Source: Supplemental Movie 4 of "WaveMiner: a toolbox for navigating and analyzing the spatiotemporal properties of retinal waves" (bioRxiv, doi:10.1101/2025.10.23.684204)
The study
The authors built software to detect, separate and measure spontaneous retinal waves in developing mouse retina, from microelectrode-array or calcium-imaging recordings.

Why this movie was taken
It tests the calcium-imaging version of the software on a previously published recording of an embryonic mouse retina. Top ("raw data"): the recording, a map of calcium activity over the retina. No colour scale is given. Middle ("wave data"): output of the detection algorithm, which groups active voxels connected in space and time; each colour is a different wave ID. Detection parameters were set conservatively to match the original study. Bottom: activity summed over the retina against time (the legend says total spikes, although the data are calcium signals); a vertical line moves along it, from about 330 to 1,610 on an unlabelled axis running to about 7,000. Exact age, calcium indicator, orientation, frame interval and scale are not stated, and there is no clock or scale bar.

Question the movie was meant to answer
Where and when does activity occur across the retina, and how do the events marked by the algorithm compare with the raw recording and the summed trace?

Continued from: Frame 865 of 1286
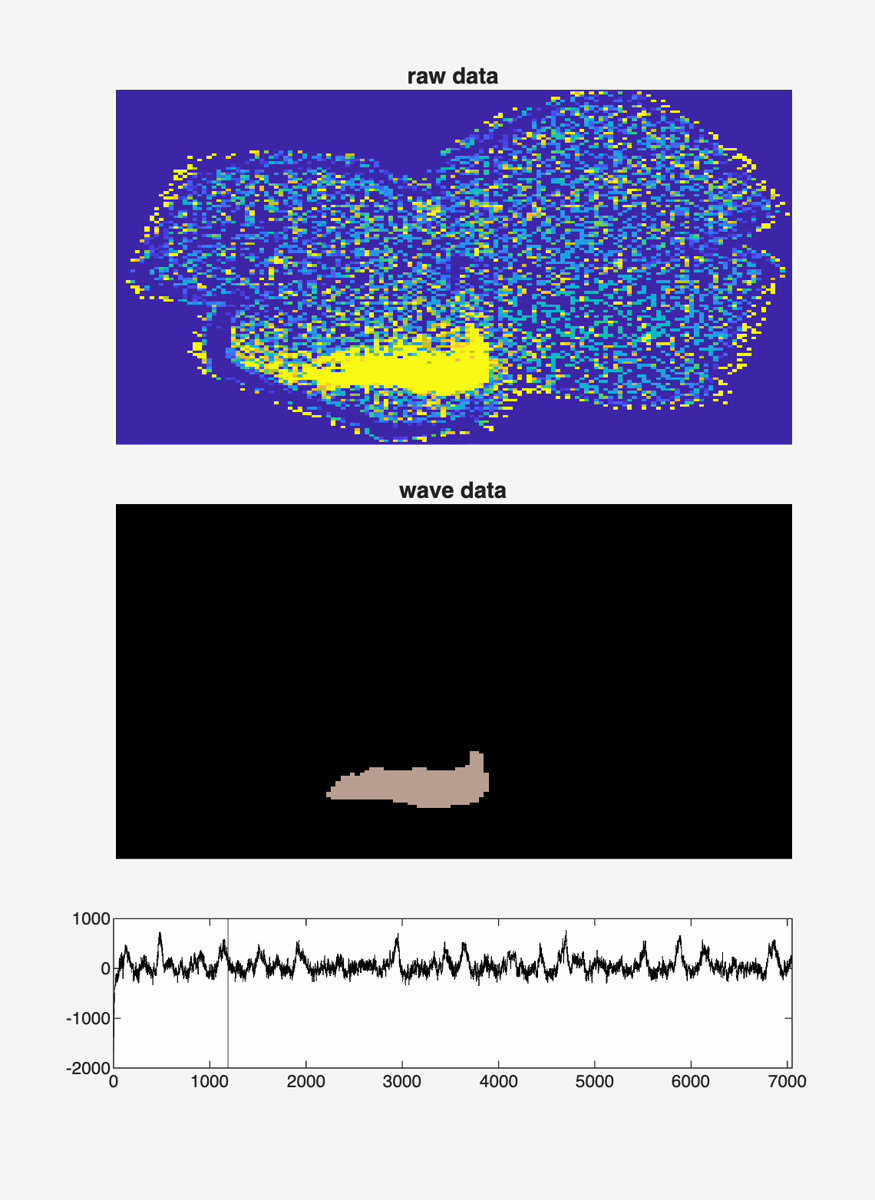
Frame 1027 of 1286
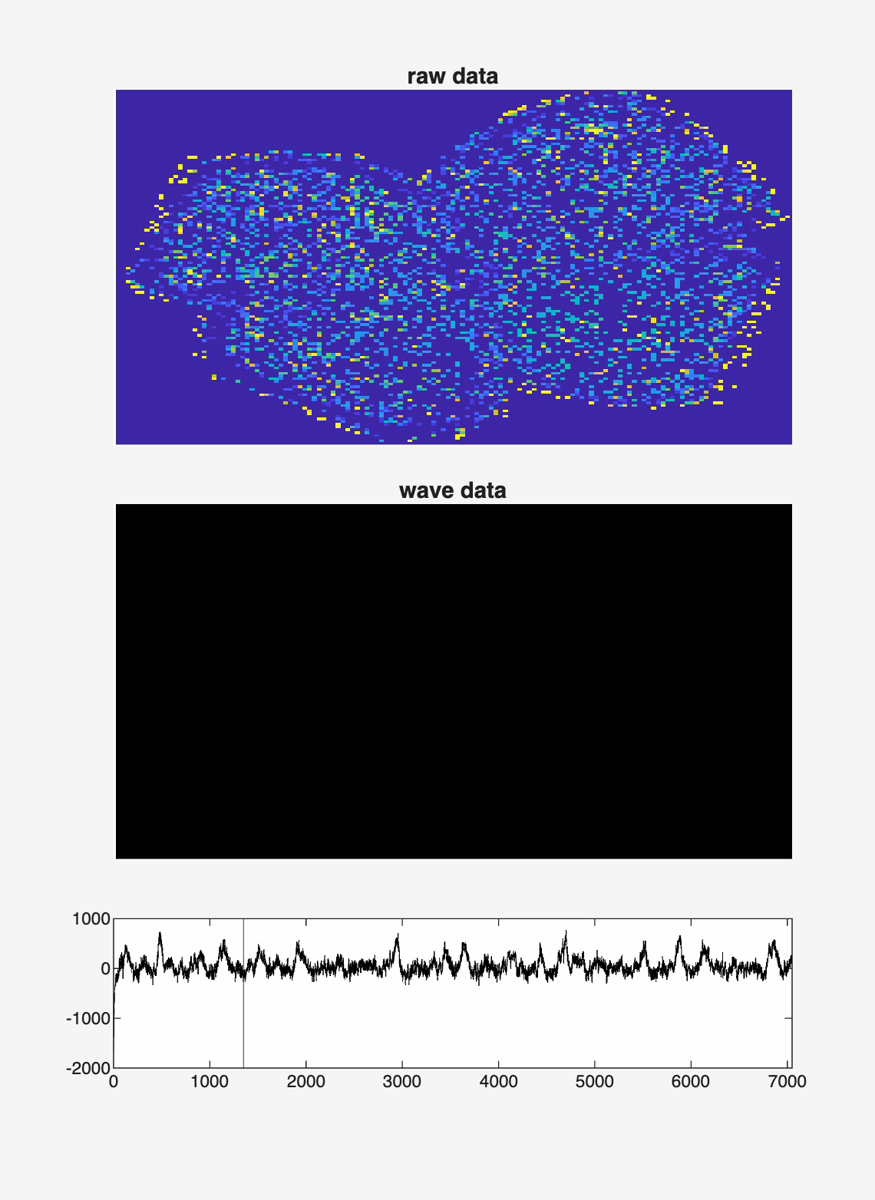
The retina has finished its second large wave, produced one more local wave, and gone quiet. In the lower left lobe, the last front contracted toward the lower margin and vanished, probably for want of excitable cells beyond it.

Before it died, a small cluster lit up in the upper left lobe and grew into a compact wave with its own ID, probably started independently. Its fading signal lay closer to the rim, so excitation travelled outward. This lies in or beside territory crossed early by the second large wave, whose cells had longest to recover. It may have stayed small because some neighbours remained refractory.

Tiny unmarked clusters then appeared near the inner end of the left notch and beside the upper notch, but soon faded. Initiation therefore continues while recruitment fails. Wave marks are now absent and the summed trace is low, before its next peak near 1,520; the speckle has again dipped and partly returned.

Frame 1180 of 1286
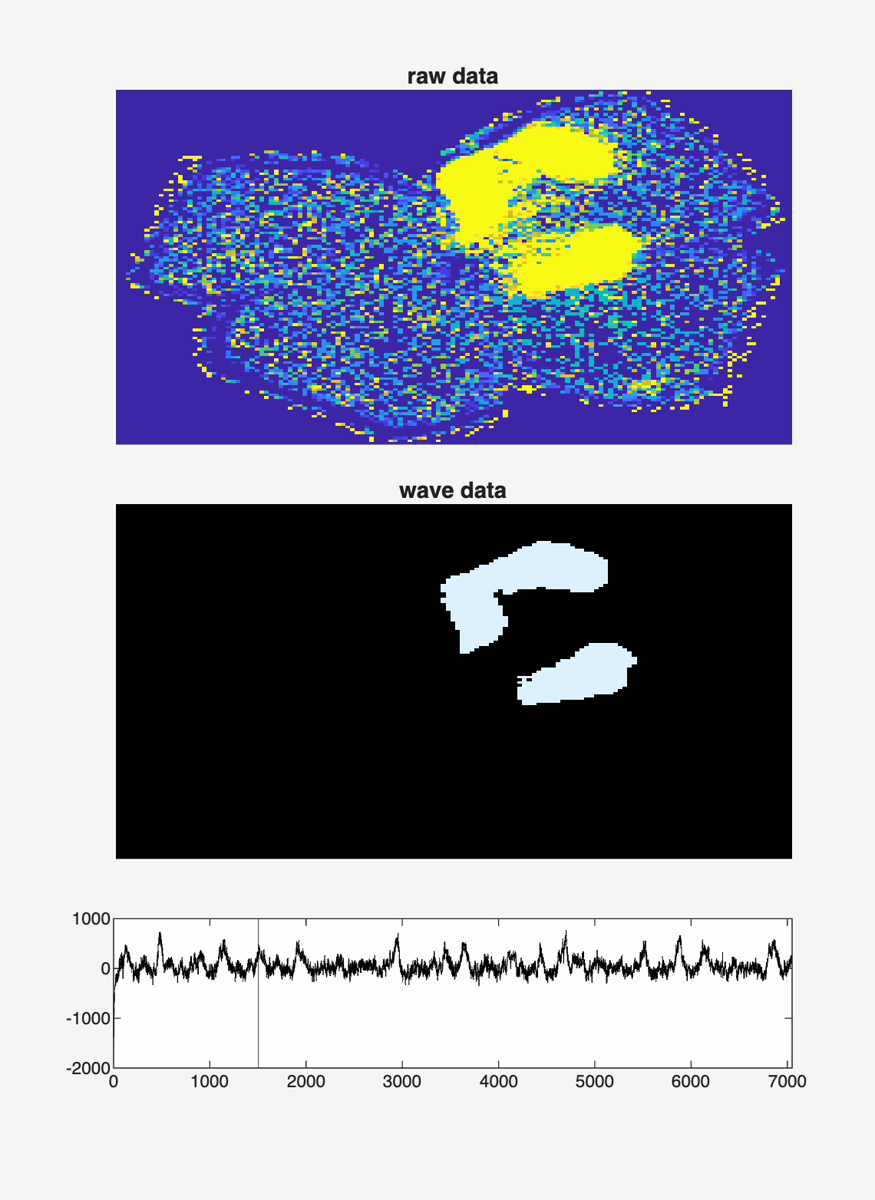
The right lobes are now carrying a large wave, lifting the summed trace towards its peak near 1,520. During renewed speckle, clusters first lit up in the inner upper right lobe and the lower right lobe. The former faded unmarked; the latter was briefly marked. A separate group in the middle of the upper right lobe, close to where the movie's first small event faded, then recruited cells toward the upper notch and central retina. As its core recovered, the active region opened into an arch along the notch and rim and a second band nearer the right notch, sharing one ID. An earlier front crossed much of this lobe, so those cells have regained excitability.

The arch abuts the upper notch without visibly entering the upper left lobe. A barrier at the cut fits, but that lobe fired recently and may be partly refractory.

In the lower right lobe, the first cluster did not simply die: as its core faded, weak signal passed down to the margin, then strengthened and moved outward along it under a second ID. The two IDs are therefore probably one weakly propagating event, whose link fell below the detection threshold. It left a fading, unmarked remnant, probably from failed recruitment.

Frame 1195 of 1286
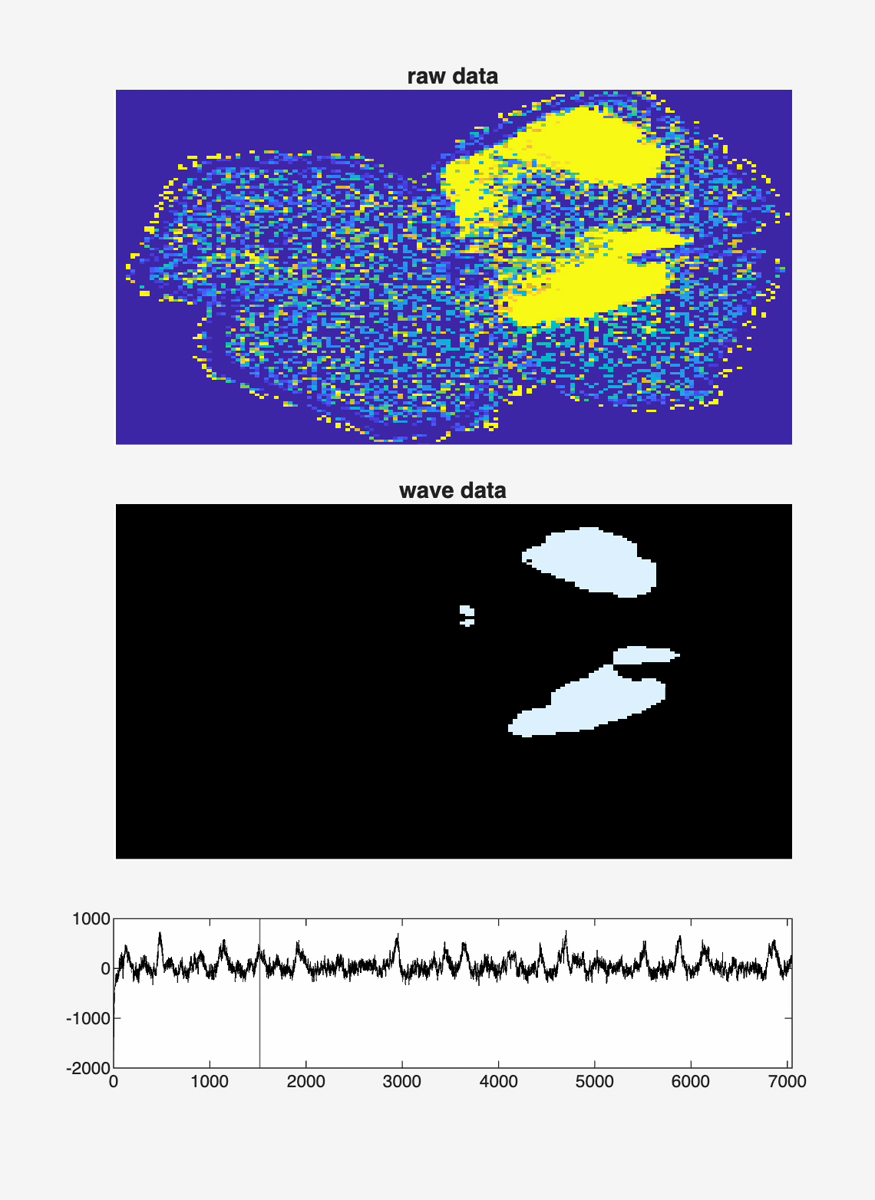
The large right-lobe wave is splitting into separate outward fronts as its side nearest the left lobes fails. Along the upper notch, cells recover from the arch's inner side until only specks stay marked, though patchy raw signal lingers, probably from slow calcium clearance. That limb never visibly crossed the cut and stalled beside the low-signal central patch, so a local barrier or recently active tissue may have stopped it. The arch's rimward end keeps recruiting cells along the upper right lobe as a compact front.

The other band moves into the lower right lobe, its central end sliding toward the lower notch. Its outer edge forks around a low-signal gap in line with the right notch, perhaps the inner end of that cut. The upper prong is thinning at its base as cells there recover.

The lower-margin remnant has faded. Recruitment and recovery roughly balance, keeping the summed trace around its peak near 1,520.

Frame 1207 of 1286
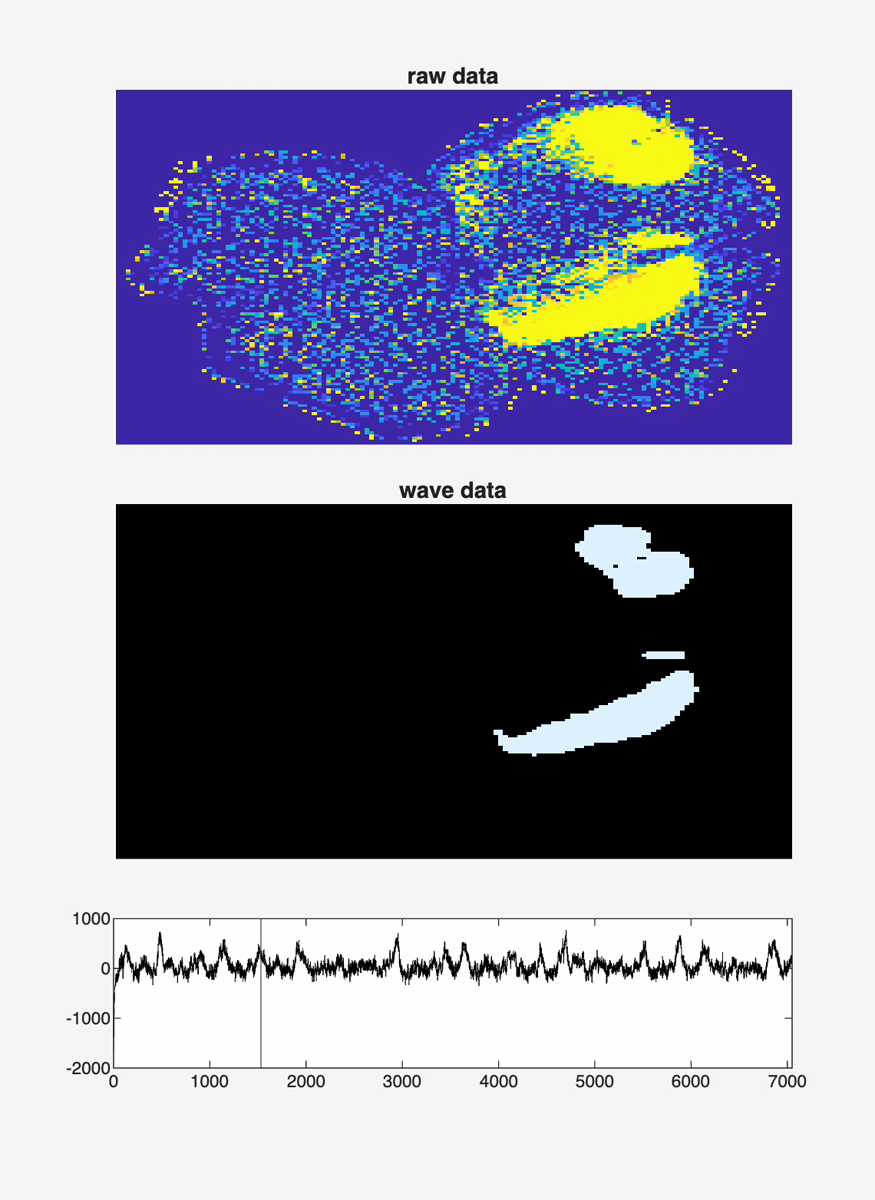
The large right-lobe wave now advances as two separate fronts, with cells behind them recovering faster than new ones are recruited. In the lower right lobe, cells on the side facing the right notch lose calcium while the opposite edge gains cells toward the lower margin, thinning the band into a crescent. Its ends extend toward the periphery and central retina. The prong has detached and shrunk from its central end, its tip barely moving. That fits a dead end along the cut, though local refractoriness could also have stopped it.

In the upper right lobe, the central tail recovers while the front moves outward along the lobe. Its inner part advances more than the part nearest the rim, and a dent and small gaps between them suggest it is starting to split, perhaps because rim cells have few excitable neighbours.

The last marked specks by the upper notch are gone, though faint raw signal lingers. The summed trace remains close to its peak, as two fronts still occupy much tissue.

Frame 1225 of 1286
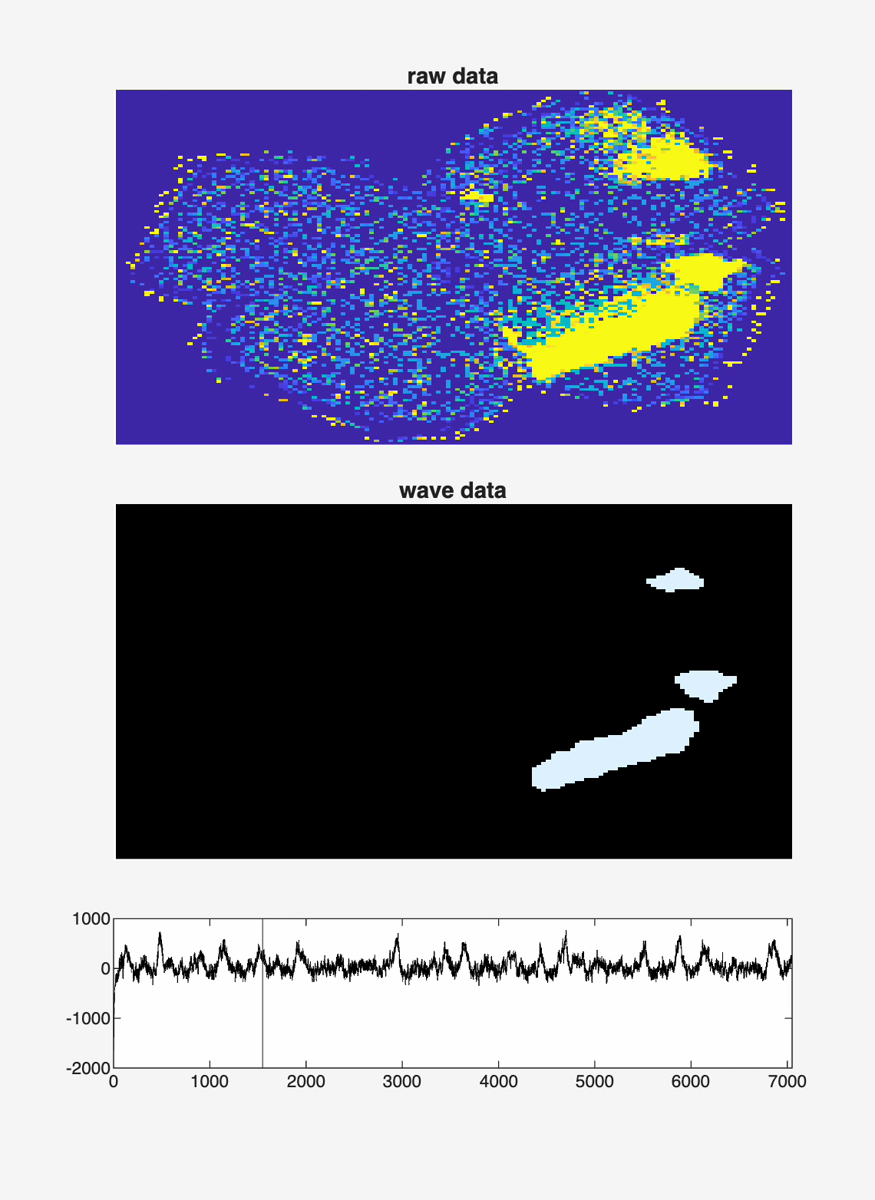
The large right-lobe wave is breaking up as recovery outruns recruitment, and the summed trace is starting down from its peak near 1,520. In the upper right lobe, the front split as its dent foreshadowed. The part nearest the rim shrank and lost its mark first, consistent with few excitable neighbours there, and the inner part then crept outward, stalled and dwindled. Patchy signal outlasts both, probably from slow calcium clearance.

In the lower right lobe, the detached prong died without further travel. The crescent still recruits cells toward the lower margin while those behind it recover. Its outer end pushed toward the periphery beside the right notch, then separated as the connecting cells recovered. Its central end slid along the lower notch without visibly entering the lower left lobe. Failure here from both sides favours a barrier, though refractoriness on the left remains possible.

A small unmarked cluster has just appeared where the upper-notch arch faded, too recently to tell whether it is a new initiation.

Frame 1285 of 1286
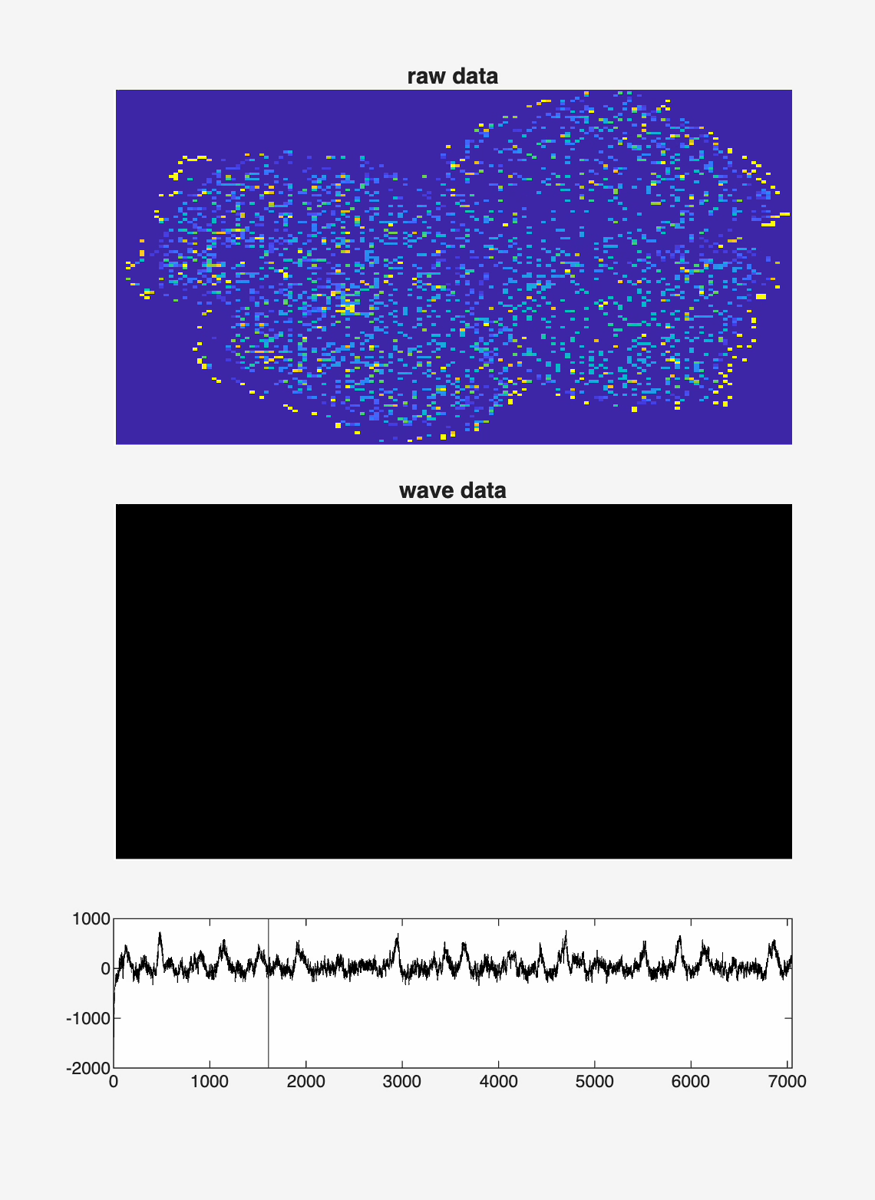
The last large wave has burned out and the retina is quiet again. In the upper right lobe and beside the right notch, the remnants shrank in place and were gone first. The crescent kept recruiting cells toward the lower margin while losing them from its rear and both ends, so it contracted into a compact patch near the edge and died there. Too few excitable cells ahead is the likely reason. Its raw signal briefly outlasted its mark, fitting slow calcium clearance.

Initiation continued without recruitment: a small unmarked cluster fired in the lower left lobe near its margin and soon faded, and a fainter one near the inner end of the left notch is now weakening. The upper-notch cluster disappeared without becoming a wave.

The summed trace is low. Its three highest peaks matched the three large waves; the merged right-lobe wave made a lower peak near 900, while still smaller waves barely registered. None of the large waves crossed between left and right lobes. Fronts from either side stopped along the same silent line, from the upper notch past the low-signal central patch to the lower notch. A line that stays put while recent activity on each side varies suggests a fixed barrier, probably the cuts with the optic nerve head between them, better than residual refractoriness.

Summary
Cells in the embryonic retina probably depolarise their neighbours, take up calcium and then recover, so activity travels as waves. Other work shows that embryonic waves need both gap junctions and nicotinic acetylcholine receptors (PMC9988258); this movie does not test that. With no clock, times are frames, each one unit on the trace axis.

The retina began without a marked wave (frame 1). A large wave started at the inner end of the left notch about frame 94, filled both left lobes (136–166), shrank to a lower front by 208 and was last marked about 265. Local waves followed. Two active groups in the right lobes joined near 568 and separated by 592. A second large wave began along the left notch shortly before 754, rounded its inner end (802–835), and died near the lower margin about 910. A third began in the upper right lobe about 1120, was splitting by 1195 and was gone by 1285. Each large wave covered roughly 35–40% of the tissue that was ever recruited, the merged wave about a quarter, and the others 5% or less. Cells behind each front lost calcium as cells ahead gained it, and re-excited territory shows that any refractoriness was temporary.

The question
The movie answers it clearly for where and in what order activity occurs, but only partly for detection accuracy. Large waves occupied the left lobes twice, then the right, matching trace peaks near 480, 1,150 and 1,520 (frames 151, 820, 1195). The merged wave produced a lower peak near 900 (just before 592). Smaller waves barely lifted the trace: at 208 two marked regions were active while it was near baseline. Conversely, it was modestly raised at frame 1 without any wave, so it also follows retina-wide speckle. The algorithm captured the main fronts and ignored the speckle, but trimmed active edges and fading tails and omitted small clusters (208, 754). It gave one ID to groups that began apart and later joined (568), and probably two IDs to one weak event in the lower right lobe (before 1180). Without a frame interval, scale or independent ground truth, speeds and error rates remain unknown.

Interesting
1. No large wave crossed between left and right lobes. Fronts from both sides stopped on one silent line, from the upper notch past a persistently dim central patch to the lower notch (208, 865, 1195). Its fixed place across different activity histories favours a structural barrier, probably cuts with the optic nerve head between them, over refractoriness. I am fairly confident of a barrier, less so of the patch's identity. A structural image of this retina, or recordings from differently cut ones, would settle it.

2. Some places initiated repeatedly: the inner end of the left notch (about 94 and 466) and the lower side of the right notch (about 193 and 478). This may reflect excitable sites or an effect of cutting. Confidence is low from so few events, and published embryonic recordings found no initiation bias (PMC9988258). Mapping initiations through the full recording, and in retinas cut elsewhere, would test it.

3. The same site could launch waves of very different size. The left-notch site started a large wave, then a tiny failed event (136, 532); the right-notch site did the reverse (208, 568). Site alone therefore does not set the outcome; local recovery or momentary coupling may. Small events that do not propagate are also described at this age in other recordings (PMC9988258). Relating spread to time since the surrounding tissue last fired, then repeating under partial gap-junction or nicotinic block, would test both.

